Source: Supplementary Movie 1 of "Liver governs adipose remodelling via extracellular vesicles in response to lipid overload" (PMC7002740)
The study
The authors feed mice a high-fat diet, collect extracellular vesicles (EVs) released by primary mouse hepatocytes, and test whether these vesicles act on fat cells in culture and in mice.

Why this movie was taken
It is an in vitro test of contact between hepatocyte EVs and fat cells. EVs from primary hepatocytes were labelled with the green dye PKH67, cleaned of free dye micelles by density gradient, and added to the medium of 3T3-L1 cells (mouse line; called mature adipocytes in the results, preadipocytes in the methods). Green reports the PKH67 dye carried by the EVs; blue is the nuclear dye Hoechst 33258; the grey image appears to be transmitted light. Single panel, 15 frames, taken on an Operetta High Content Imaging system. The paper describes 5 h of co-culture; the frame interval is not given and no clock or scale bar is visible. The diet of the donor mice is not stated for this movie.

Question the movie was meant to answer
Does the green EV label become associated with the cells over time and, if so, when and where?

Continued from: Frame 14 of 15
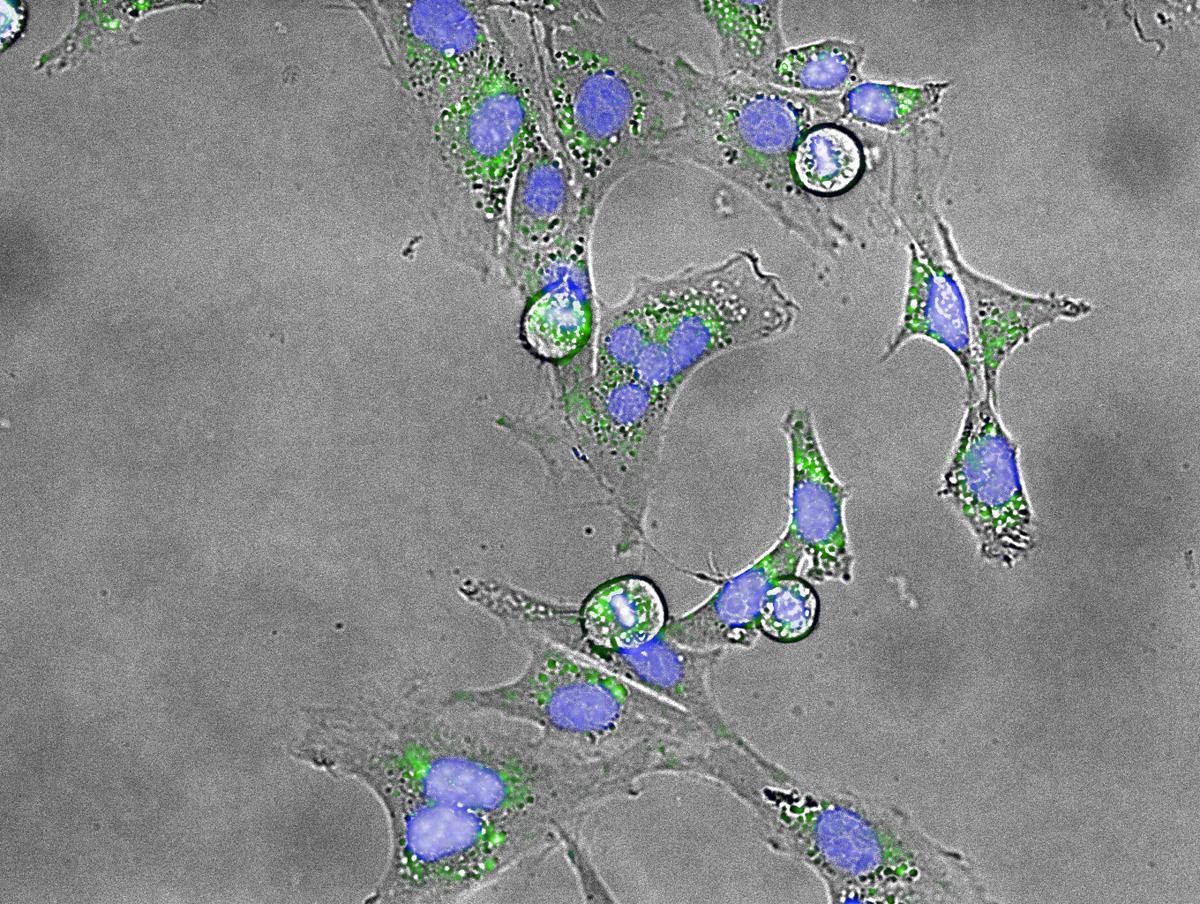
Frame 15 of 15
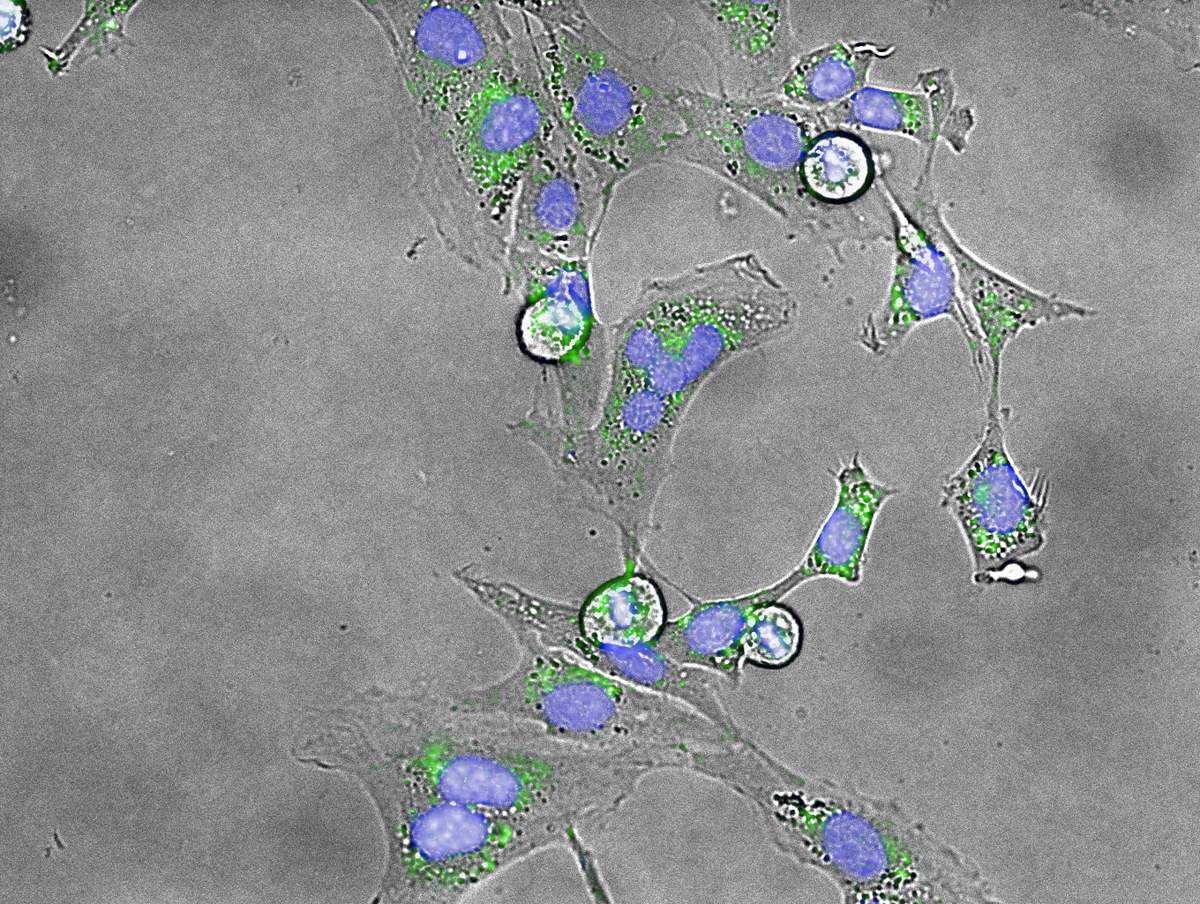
The mitotic cells remain held before anaphase. The smaller of the two lower rounded cells now shows a compact chromatin bar where it had shown a round patch, as when a metaphase plate turns edge-on. The larger one beside it still has unseparated chromatin, and the upper right cell's ragged bar has become less regular, which may be another tilt.

The central cell keeps its four nuclei and has extended its lower end to the rounded cell below. Its PKH67 puncta cluster among the three upper nuclei, possibly where microtubules converge. The compacted lower cell has moved toward the open substrate, drawing out a thin tether to its neighbour and carrying puncta on both sides of its nucleus. The right-hand cell has pulled the neck to its labelled rear lobe into a fine thread without breaking it.

Cell-associated label is still creeping up, more slowly than in the first half of the movie, and more of it now lies close to nuclei than in frame 4. The movie therefore supports early, uneven association followed by continued, slowing accumulation and largely perinuclear gathering, but cannot prove cargo delivery or exclude dye transfer.

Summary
Adherent, motile 3T3-L1 cells collect PKH67-labelled material from hepatocyte EVs as discrete puncta. The likely route, known from other cells, is surface binding, endocytosis and transport toward perinuclear endosomes and lysosomes. If 15 frames span the stated 5 h, each interval is about 21 min, but this is an assumption. Label was undetectable in frame 1, present in a few cells by frame 2 (about 20 min) and in most spread cells by frame 4 (about 1 h). It kept rising, nearly threefold from frame 4 to frame 10 (3.2 h) and by roughly another quarter to third by frame 15, while gathering around nuclei. The brightening transmitted image makes this late rise look like a plateau. Meanwhile, cells spread, crawled, made and broke contacts, and one left a labelled lobe of cytoplasm behind on a thread. Around frames 5 to 6 (1.4 to 1.8 h) cells began rounding into mitosis with label aboard. The central binucleate cell segregated its chromatin unevenly, probably failed cytokinesis, and had four nuclei by frame 11. A right-hand cell rounded and respread, apparently without dividing. Several others had not visibly divided by the end.

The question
Partly. Cell association is clear: PKH67 is absent in frame 1, punctate in a few cells in frame 2, widespread in frame 4, and still increasing, ever more slowly, through frame 15, while open substrate stays dark. Its location is mainly cytoplasmic, often beside or around nuclei, with nuclei mostly clear, and it is uneven between cells. Retention as cells move and respread favours internalisation, but a single optical view cannot exclude surface-bound vesicles. The movie shows no dye-only or unlabelled control, so dye transfer and autofluorescence remain possible; in other cells, PKH67 passed from vesicle-poor, protein-rich fractions too [PMC5699187]. It cannot show cargo release, a response in the cells, or an effect of donor diet; exact timing is also uncertain.

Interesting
First, no rounded cell is seen to complete a normal division: three, perhaps four, stay undivided from about frame 10 to 15 (over 1.5 h), one exits with a single nucleus, and the central cell probably becomes tetranucleate. This could reflect Hoechst and light, an EV effect, or existing ploidy defects; strong illumination alone prolongs mitosis in human cells [PMC10620154]. I am fairly sure of the delay, not its cause. Image tubulin and a histone reporter with and without EVs, Hoechst and illumination.

Second, one upper cell was heavily loaded by frame 4 while neighbours held little, and it went on gaining. Uptake capacity may vary with cell cycle, differentiation or EV access; the difference is clear, its cause unknown. Track uptake alongside cell-cycle and adipogenic reporters, with a dye-only control.

Third, label persists in rounded cells and surrounds the nuclei after respreading, suggesting that dye-bearing compartments survive mitosis and regather near microtubule-organising centres. I am moderately confident of persistence, less of compartment identity. Test with confocal imaging of Rab5, LAMP1 and pericentrin, plus nocodazole.

